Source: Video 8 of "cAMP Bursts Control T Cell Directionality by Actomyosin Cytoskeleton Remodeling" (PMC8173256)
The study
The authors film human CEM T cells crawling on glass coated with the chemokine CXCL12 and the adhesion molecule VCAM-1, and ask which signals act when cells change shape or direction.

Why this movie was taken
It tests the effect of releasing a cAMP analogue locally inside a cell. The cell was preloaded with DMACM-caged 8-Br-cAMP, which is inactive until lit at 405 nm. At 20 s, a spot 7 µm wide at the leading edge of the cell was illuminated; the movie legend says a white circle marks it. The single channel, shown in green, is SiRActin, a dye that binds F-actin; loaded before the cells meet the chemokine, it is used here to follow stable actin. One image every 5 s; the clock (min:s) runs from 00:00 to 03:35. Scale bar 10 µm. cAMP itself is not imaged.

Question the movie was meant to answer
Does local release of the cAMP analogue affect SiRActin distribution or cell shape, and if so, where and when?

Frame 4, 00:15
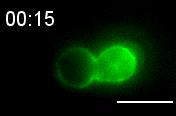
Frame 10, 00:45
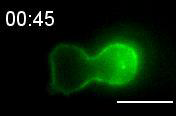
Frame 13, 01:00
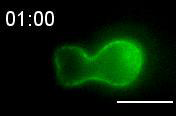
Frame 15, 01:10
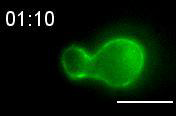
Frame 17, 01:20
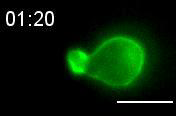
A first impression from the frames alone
A SiRActin-poor zone invades the rear lobe before the front withdraws. Seen: the neck side of the rear lobe dims from 00:30, and the dark zone spreads about 4 µm rearward by 01:00. The front edge starts to buckle only at 00:50, when no strong contraction patch is yet visible at its base. Inferred: the nucleus, or a flow of low-actin cytoplasm, may leave the front first and let it collapse, rather than being squeezed out by it. The rear lobe widens as this happens, consistent with volume transfer. Local disassembly of stable actin would look similar.

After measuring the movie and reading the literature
Dark zone enters rear before front retracts
In one crawling T cell, a dark zone that is probably the nucleus begins to spread into the rear half about 20 seconds before the front edge pulls in, and in one of two DNA-stained cells measured the nucleus was clearly seen to back away before the front edge did.

When a T cell withdraws its front, its nucleus must also relocate. Does retraction push it, or does it go first? Two tests are missing. The uncaged cell has no DNA label, so nuclear timing in Movie 8 cannot be tested, and nothing was perturbed, so no cause can be tested.

What is seen, in one uncaged cell: the neck side of the rear lobe falls from 150 to 104 grey levels between 25 and 40 s while the far rear stays at 158-172 to 50 s. The boundary moves 4.1 µm rearward by 60 s, and the dim interior area grows from under 1 to 16.5 µm2. The front edge still creeps forward to 45 s, distorts at 50 s and recedes from 55-60 s. Dimming therefore leads withdrawal by 20-25 s, and the neck shows no bright patch at 50 s. Against a simple nucleus-first story, front-edge cortex already brightens from 35-40 s, slight dimming precedes the pulse, and most rear-lobe growth comes with front loss.

Sister movies with Hoechst identify the zone. In 2 of 2 events measured, the SiRActin-poor part of the rear interior overlies DNA, with correlations down to -0.88, although Movie 4 weakens to -0.30 to -0.40 during the key frames 22-24. The order is clear in 1 of 2. In Movie 4 the nuclear front retreats by 3.1 µm between 70 and 110 s while the cell edge does not, and the edge recedes from 120 s as front SiRActin jumps; but a weaker actin rise starts together with nuclear retreat. In Movie 3 the cell shortens and a neck-side patch brightens as the nucleus enters the neck, so no lead is shown. The DMSO control did not retract and cannot test order.

I conclude that the dark zone is very probably the nucleus, and that in this cell it probably starts moving before the edge does. That its exit lets the front collapse is an inference I rate at about 0.15; early cortical squeezing or rear relaxation are each more likely.

The paper shows stills of this cell (Figure 5C) and a sequence of cAMP, actin, retraction (5F), without a nuclear step. Its Figure S2 kymographs include the nucleus (legend); I could not see those images, so the order may be readable there. Nearest outside work ties MTOC position to protrusion retraction in dendritic cells and myosin IIA to nuclear squeezing in T cells. What remains new is a timing in very few events; it needs DNA, membrane and actin imaging during uncaging at 1 s in 3D, with and without myosin inhibition.

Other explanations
Identity of the zone: local disassembly of stable actin alone 0.08 (for: neck cortex falls 104 to 80 in Movie 8, rear SiRActin falls 121 to 50 in Movie 4 as the nucleus arrives, and weak correlation in frames 22-24; against: match to Hoechst in 2 of 2 events; it may well add to nuclear exclusion); flow of low-actin cytoplasm without nucleus 0.05 (against: same match, large later dark disc); widefield thinning of the rear lobe 0.04 (for: it widens; against: DNA match); bleaching, focus or display 0.01 (against: steady far rear to 50 s). 
Cause of the movement, not decided: front or neck cortical actomyosin squeezes the nucleus back, about 0.45 (for: early front-cortex brightening in Movie 8, neck patch in Movie 3, front rise in Movie 4; against: front area not shrinking and edge advancing at 30-45 s in Movie 8); loss of rear contractility lets it in, about 0.35 (for: neck cortex and rear SiRActin drop; against: not perturbed, intensity is not tension); other, including pulling by microtubules, 0.2 (no evidence here). A pure 405 nm light effect cannot explain labelled events without uncaging, but in Movie 8 it or a spontaneous retraction is possible (published control retractions about 18%).

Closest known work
Nearest: the source itself, PMC8173256 (opened): same cells, nucleus labelled and plotted, actin then retraction; it does not state nuclear timing in the text read. Nearest outside: PMC7265309 (opened, passages): in dendritic cells protrusions remote from the MTOC retract via Lfc/RhoA/myosin, and lateral protrusions retract as the MTOC passes. Same: organelle position tied to which protrusion withdraws. Different: MTOC, not nuclear retreat; no cAMP. PMC3777879 (opened, passages): T cell myosin IIA behind and around the nucleus needed to squeeze it through endothelium. Same: actomyosin and nuclear passage. Different: forward through a barrier. PMC8595366 and PMC12307229: search abstract only, not opened; neutrophil repolarisation limited by rear myosin, and nucleus/central actin in dense environments. What is left as new: a timing order in one labelled T cell event plus a matching dark-zone order in one uncaged cell. Eight title/abstract searches found no such statement; that is a shallow search.

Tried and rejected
First neck finding failed because the scale bar was included; redone. Main-movie front/rear areas after 80 s not used (mis-set neck). Movie 3 neck position jumps from frame 61, and its transmitted-light tip merged with a neighbour cell (values over 40 µm), so edge order there could not be measured. Whole-cell SiRActin-Hoechst correlation in Movie 3 weakens from -0.6 to between -0.1 and +0.1 as front actin and nucleus overlap; only rear-half interior correlation is used for identity. Movie 9: no collapse; bright rear area shrinks 5217 to 2941 px by 60 s and the 5th-percentile interior stays about 84-101 to 170 s, apart from frame 5 with the circle, falling to 73-79 late as the cell fades; so no dark zone invades, but without retraction it tests nothing about order. Other retractions in Movies 3 and 4 (e.g. Movie 3 frames 12-28, Movie 4 frames 1-11) were not measured. Bleaching and focus rejected for the first 50 s only.

